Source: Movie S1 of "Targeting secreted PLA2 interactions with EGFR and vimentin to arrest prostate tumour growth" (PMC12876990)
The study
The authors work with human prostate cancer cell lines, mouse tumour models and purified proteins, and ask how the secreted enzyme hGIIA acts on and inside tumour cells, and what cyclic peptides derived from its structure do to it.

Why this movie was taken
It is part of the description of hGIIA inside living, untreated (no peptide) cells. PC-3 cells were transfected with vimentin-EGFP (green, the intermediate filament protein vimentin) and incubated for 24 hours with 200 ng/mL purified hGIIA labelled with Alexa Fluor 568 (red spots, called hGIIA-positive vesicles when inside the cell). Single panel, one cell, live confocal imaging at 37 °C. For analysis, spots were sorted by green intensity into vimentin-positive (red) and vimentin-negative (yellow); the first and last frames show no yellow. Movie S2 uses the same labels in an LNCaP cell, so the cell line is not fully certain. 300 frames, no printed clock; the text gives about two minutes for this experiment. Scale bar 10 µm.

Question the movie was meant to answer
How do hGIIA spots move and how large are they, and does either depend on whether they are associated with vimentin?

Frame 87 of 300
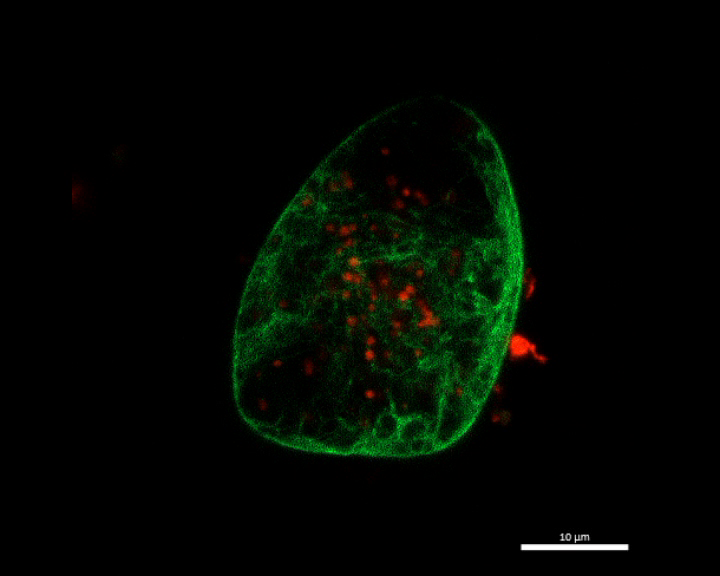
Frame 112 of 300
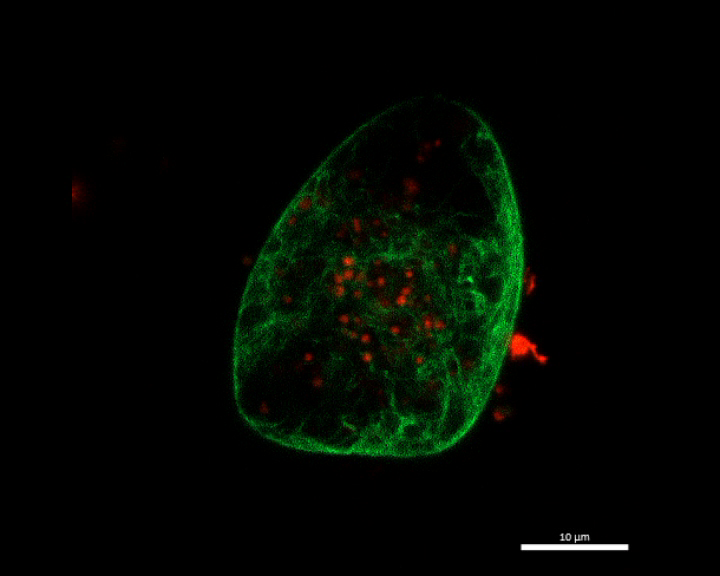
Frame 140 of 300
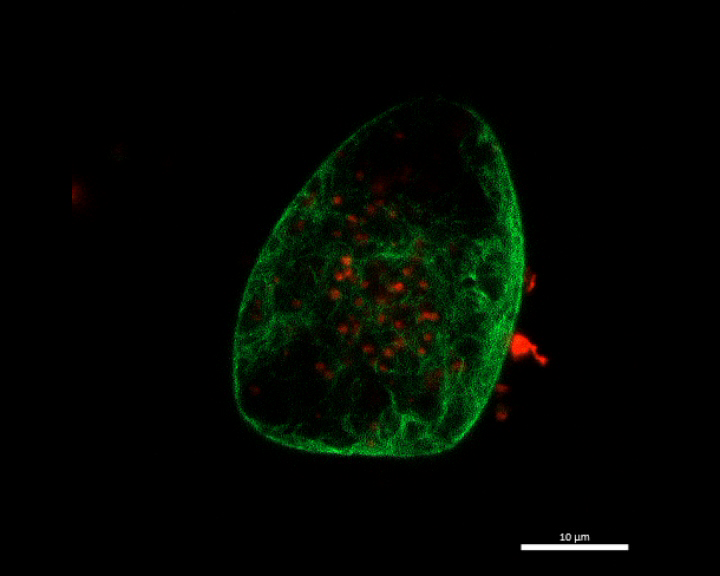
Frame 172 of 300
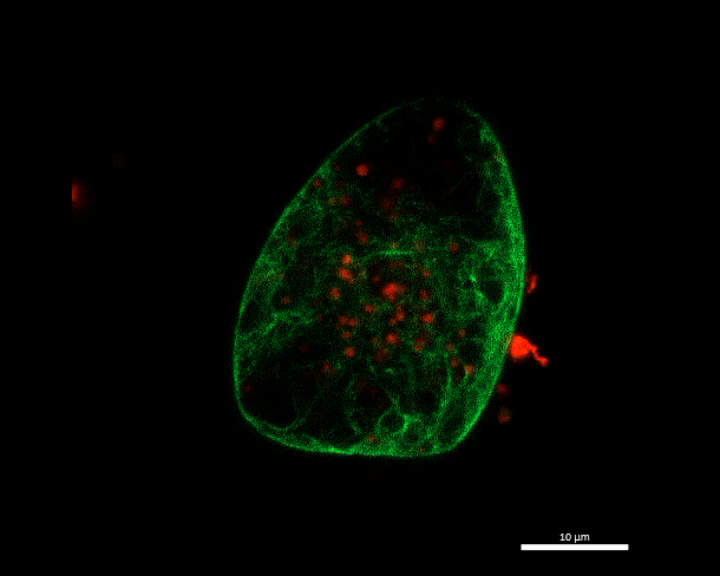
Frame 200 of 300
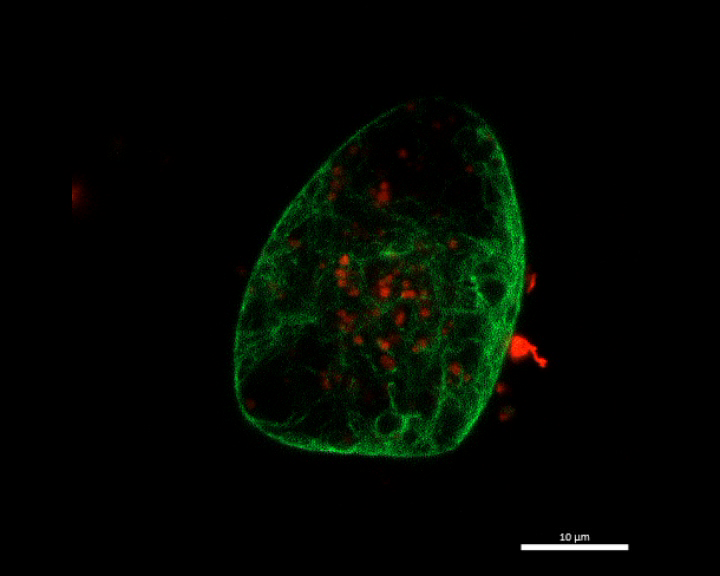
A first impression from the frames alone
A docking site at a vimentin strand end holds an hGIIA compartment for about a minute, then lets it slide. Seen: the compartment that crept through the mesh stops beside the strand's end by about frame 86-94. A spot there stays within a few tenths of a micrometre from about frame 112 to 248, roughly 55 s if the movie lasts two minutes, while neighbours come and go. It then slides about 1 µm onto the spots below by frame 274, as the strand above changes from a short straight bar to a longer, arched outline. Inference: directed transport, capture and release at one filament site is the best single candidate here for real vimentin tethering. It is more specific than the weak whole-cell correlation between vimentin signal and speed. Crowding, a microtubule end or an ER contact could also anchor it.

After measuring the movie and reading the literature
A vesicle parks near vimentin, then moves on
Once, in one tumour cell, an enzyme-filled vesicle travelled about 4 µm, stayed put for roughly 170 frames in vimentin mesh beside two other slow vesicles and then dropped onto them, but what held or freed it is untested and the tip of the bright vimentin strand is an unlikely cause.

What holds or frees the vesicle is untested: depth, ER and microtubules were not imaged, and no knockout cell was filmed with this readout. What follows is one event in one cell and one plane.

The event is real. A bright hGIIA compartment enters from the upper left of the central mesh and runs almost straight, 3.8 µm net over 4.1 µm, in frames 58-92. It then parks. In frames 112-248 it is found in 137 of 137 frames, 95% of the time within 0.39 µm of one place, and its track has no gap from frame 58 to 269, so it is most simply one vesicle. Around frames 265-275 it drops about 0.9 µm onto two compartments just below. Debris outside the cell moves far less. Tested at a single point, its hold of 169 frames is the longest among 51 interior samples, median 24. The 137 frames last about 55 s or 86 s, depending on the frame interval.

Capture by the strand's end fares badly. The bright strand ends about 3 µm away, its body does not move with the vesicle (r 0.02 and 0.11), and it changes length several times while the vesicle stays. The faint fibre between them does move weakly with it (0.16 and 0.24, null 0.14).

A looser role for vimentin stays open. The site was vimentin-rich before and after the stay (about the 80th percentile), and 6 of 28 co-movement tests, all in adjacent patches, exceed chance. Neighbouring spots in poorer vimentin hold any one point for a shorter time, 66-122 frames, although their wider area is never empty in 300 frames. Against vimentin, green does not rise when the vesicle arrives, the vesicle moves with its two neighbours along y (0.51, 0.41), long holds are commoner in the one c2-treated cell (16% against 0%), and vimentin knockout lowers displacement. I favour shared perinuclear surroundings, at little better than even odds.

The paper shows this cell in Fig. 6e with slower speed for vimentin-positive vesicles, and its legends already say that vesicles dock on filaments and can stay stationary. Arrest of caveolin vesicles by vimentin and anchoring of endolysosomes by perinuclear vimentin are in print. In the only other vimentin-labelled cell I found no such event (0 of 1). What is left is a single, well-measured example of a known kind.

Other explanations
1. Vimentin contact at a mesh node (not the bright strand end), 0.32. For: green-rich site before and after, adjacent-patch co-movement, slower steps in greener places (rho -0.24, p 0.005, 133 windows, not independent), longest point-hold in richer vimentin and dwell against green rho 0.27, p 0.06, the paper's class-wide slowing. Against: net displacement against green only -0.12, p 0.15; no green rise on arrival; long holds under c2 in 1 cell; lower, not higher, displacement in vimentin-knockout DU145.
2. Capture and release by the bright strand's end as written, 0.05. Against: 3 µm gap; strand body (x 380-426) r 0.02 and 0.11, below null; repeated strand changes without release. For: a wider box including the strand and the faint extension gave x r 0.21, null 0.16; the faint-extension patch (x 360-400) gave 0.16 and 0.24, null 0.14; the strand lengthens shortly before or during release, one coincidence.
3. Several vesicles passing through one place, 0.03. Against: no detection gap in frames 58-269.
4. Drift, focus change or crosstalk as the whole story, 0.02. Debris moves far less. Crosstalk is real (about 10% of red in green at external debris) and explains part of the yellow, not the green present without the vesicle. Slow depth change cannot be excluded in one plane.

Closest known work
Nearest: PMC12876990 (source, opened): same cell, docking and stationary vesicles stated, class averages plotted. What is left as new is only the time course and neighbourhood of one residence event.
PMC7650580 (opened in passages): vimentin filaments physically arrest caveolin-1 vesicles; knockout frees them under hypo-osmotic shock. Other cargo, no strand-end dwell in the passages read.
PMC10505911 (opened in passages): perinuclear vimentin anchors ER and endolysosomes with RNF26, which joins the vimentin and ER explanations.
PMC3423045 (opened in passages): astrocytes lacking intermediate filaments have less mobile late endosomes/lysosomes after interferon, the opposite sign.
PMC13222947 (same group, opened in passages): repeats the slower, smaller vimentin-bound vesicles; no dwell event in passages read.
PMC4930482, PMC8316374, PMC12937800 (abstracts only): immobile perinuclear vesicle cloud, ER tethering, active motor pauses.

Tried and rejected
Rejected: repeated frames; stage drift, using debris and distant spots; relay of vesicles. Crosstalk was estimated from external debris and subtracted before repeating the co-movement test, because an uncorrected patch near the spot (r about 0.3) could be partly bleed-through. Positive control for registration: a 0.7, -0.4 px shift was recovered as 0.6, -0.35. Integrated red in the box is 41.0-43.1 in each ten-frame block from frame 251 to 300, down from 51.6 at 231-240, so loss at release is unlikely; contact against fusion cannot be decided. My first draft called the pair's hold 'as long or longer'; that rests on box occupancy and is withdrawn as a like-for-like claim. The S4/S5 dwell comparison uses 1 cell each with different displays. A check and part of a check stopped with errors and were rerun.

